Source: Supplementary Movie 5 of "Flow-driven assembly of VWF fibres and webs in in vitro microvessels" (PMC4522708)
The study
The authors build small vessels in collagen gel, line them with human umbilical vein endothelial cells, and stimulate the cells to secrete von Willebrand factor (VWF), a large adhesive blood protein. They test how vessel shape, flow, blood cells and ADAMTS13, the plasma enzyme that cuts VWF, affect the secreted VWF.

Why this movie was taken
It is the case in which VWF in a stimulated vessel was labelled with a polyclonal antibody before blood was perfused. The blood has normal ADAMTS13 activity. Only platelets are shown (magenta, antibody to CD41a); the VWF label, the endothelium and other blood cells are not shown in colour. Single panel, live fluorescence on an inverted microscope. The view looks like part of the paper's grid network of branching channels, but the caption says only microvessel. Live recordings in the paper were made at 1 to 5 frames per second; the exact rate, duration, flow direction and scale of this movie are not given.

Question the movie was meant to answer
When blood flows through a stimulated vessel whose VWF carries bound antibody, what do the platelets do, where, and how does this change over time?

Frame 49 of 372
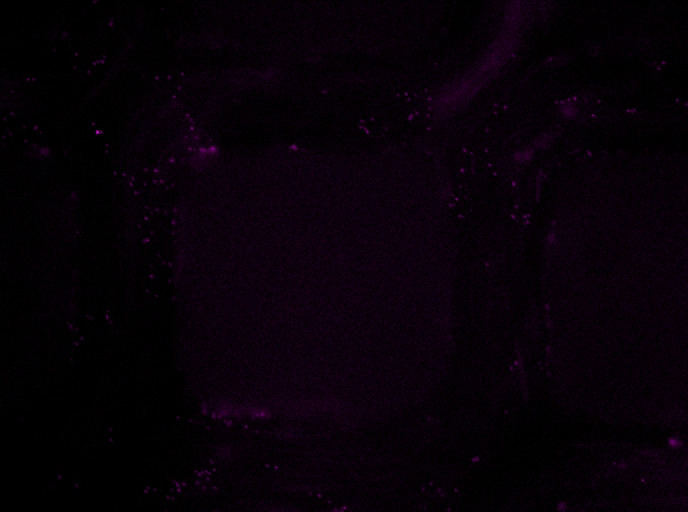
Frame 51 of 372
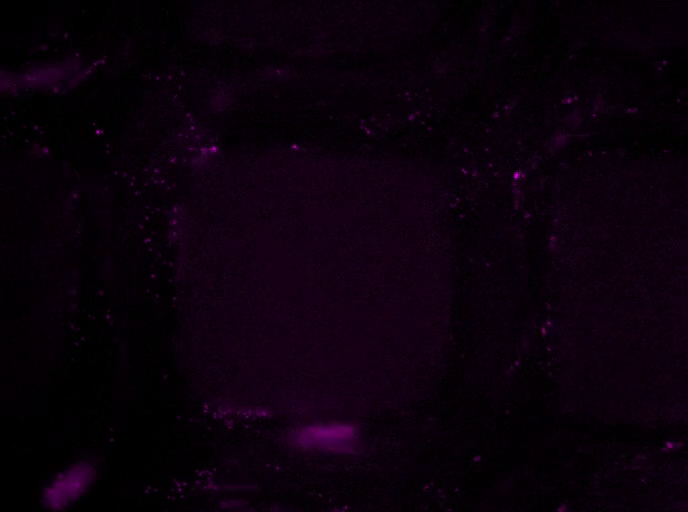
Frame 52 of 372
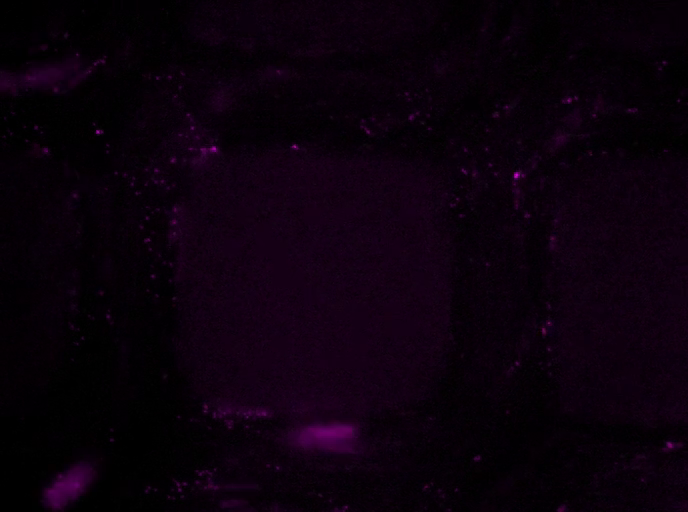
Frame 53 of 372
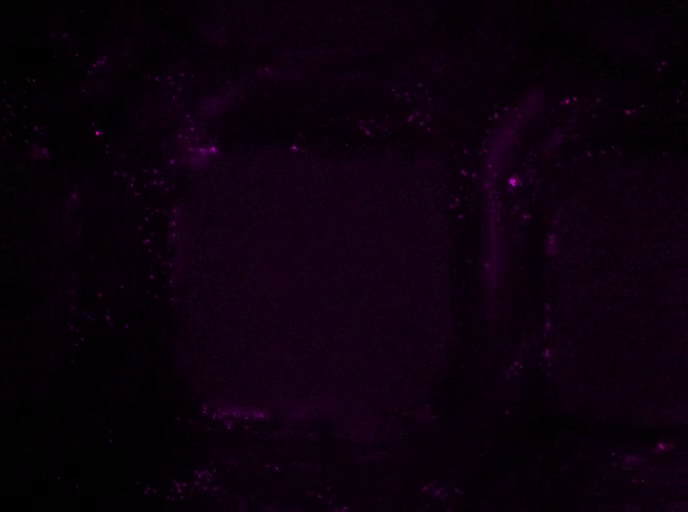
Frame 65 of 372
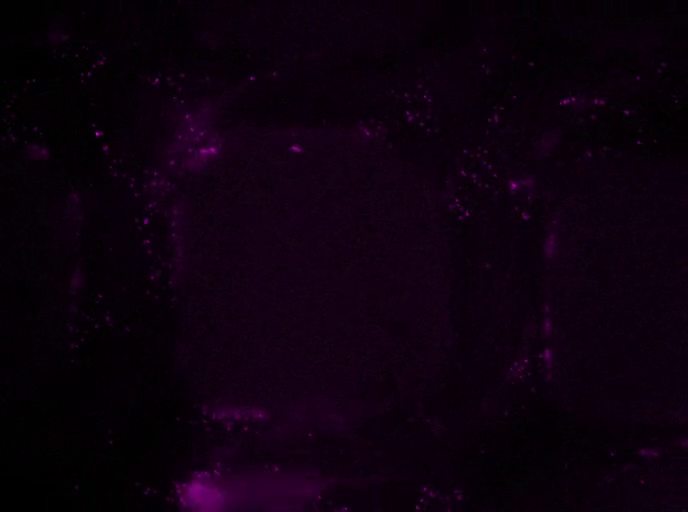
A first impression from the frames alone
The late colony map is already laid down by the first captured platelets. Seen: the sparse singles at frames 43-75 form groups at both upper junctions, midway along the upper channel, and at two places in the lower channel. When the surface returns to focus at frames 233-328, dense colonies occupy much the same places, including the slanting edge beside the central sidewall, and the bare areas between remain mostly bare. Early capture therefore appears to predict a lasting footprint that fills in instead of spreading. Inference: anchored VWF, or the shear that exposes A1, is fixed in patches before or soon after blood arrives, and later platelets densify those patches. The alternative is that the first platelets recruit the later ones.

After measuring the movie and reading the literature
First-caught platelets mark where later platelets gather
In one movie of an artificial vessel whose sticky VWF protein was pre-labelled with antibody, the first platelets to stick already outlined the wall patches where about two thirds of later platelets landed, and about a third of early platelets had one at the same spot later; the cause was not imaged.

The test that would settle the cause, a VWF image of this field before blood, is missing. What follows is about position in one movie and one field.

A stimulated grid vessel with antibody-coated VWF receives blood, and only platelets are visible. The first reader proposed that the earliest captured platelets already draw the late map of colonies. The pixels support this. Early and late focus periods show the same surface: single platelets coincide and 7 of 7 boxed colonies correlate best at 0-1 px. Of 263 early platelets, 35% have a late platelet within 1.5 px, against 3% at random. Of 402 new platelets, 278 (69%) lie within 15 px of an early one, in 43% of the area; density there is 3.4-5.6 times that beyond 25 px. The 99 platelets at frames 34-41 are already clustered, and 98% lie within 10 px of a late one.

Limits count against a stronger claim. Thirty-one per cent of new platelets land outside the early footprint, and 65% of early platelets have no exact late match. When the test area is cut to within 8 px of detected spots, the filling-in measure reverses (r -0.38), within its shifted range of up to 0.47 on the positive side; with a 20 px limit it holds (r 0.43, shifted maximum 0.30). So early platelets separate colonies from bare floor; they do not rank places within colonies.

The simplest cause is an adhesive template present before blood. VWF is secreted first, blocking GPIb removes most adhesion (Fig. 5d), and cultured endothelial cells express VWF as a mosaic. But Fig. 7a, the same condition, shows platelet patches where VWF label is weak and VWF-rich floor with few platelets. 'Patches of VWF' is thus an inference. Recruitment by early platelets stays open: there is no excess at contact distance but a slight one at 5-6 and 8-12 px. Flow delivery could not be tested.

Fixed spots occur in 4 of 4 other movies, including both with GPIb blocked, so staying put is not special to antibody-coated VWF. Whether colonies fill in there is unknown, since the test used was unsuitable.

The paper reports stable thrombi, end-point patches and a platelet pattern that follows VWF, but no early-to-late comparison in the parts examined. What is left as new is a fine-scale measurement of an expected rule.

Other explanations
1. Early platelets recruit later ones. About 20% as the main driver. For: slight excess of new platelets at 5-6 px (51 vs 38 in the jittered control, above its 95% range) and at 8-12 px (134 vs 111 and 162 vs 129, above range). Against: no excess at contact, 2.5-5 px (38 vs 37, 29 vs 32); jitter spills points out of colonies and can create mild excess; the earliest platelets are already clustered. Not excluded.
2. Flow delivery or local shear on a uniformly adhesive wall. About 10% alone. For: colonies favour junctions and corners; the paper links VWF strands to shear and turns. Against: irregular colonies and bare gaps within one channel. Flow direction is unknown, so not tested.
3. Focus or tilt artefact, under 5% for the main pattern: bare gaps lie between sharp colonies. It may contribute at the dark lower-left junction; not tested separately.
4. Opposite surfaces: rejected, 7 of 7 colonies register at 0-1 px.
5. Fixed debris: rejected as main cause; spots rise from 99 to 504 and none are detected in the central island in the medians of frames 68-80 and 229-243 (8 noise detections in the noisier 51-61 median). In the other movies fixed debris was not separated from platelets.

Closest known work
Nearest: PMC4522708 (source, opened). Same system; states that platelets bind preformed VWF, that their pattern follows VWF, and that antibody-first thrombi persist. Left as new: only the single-platelet, early-to-late positional measurement in one field.
PMC5154372 (opened, passages): VWF mosaic in cultured endothelial cells including HUVEC; no platelet mapping in the passages read.
PMC8652131 (opened, passages): anchored endothelial VWF strings recruit platelets under flow; end-point counts.
PMC3612042 (opened, passages): VWF strings anchored to HUVEC; concerns complement.
PMC3133621 (abstract only, not opened): an antibody to VWF A2 reduces ADAMTS13 cleavage.
Six searches of titles and abstracts found no early-versus-late platelet map on secreted endothelial VWF; absence from such a search is weak evidence.

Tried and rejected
Opposite surfaces: rejected (7 of 7 colonies at 0-1 px). Contact recruitment: no excess at 2.5-5 px, small excess at 5-6 and 8-12 px; rival kept open. Fig. 7a against the movie field rotated 180 degrees, by eye: no convincing match, so no VWF map. Colony filling with a tight mask: negative in the other movies and in the main movie; judged unsuitable because the mask removes the bare floor, and reported as a limit. One script returned no output and was rerun.

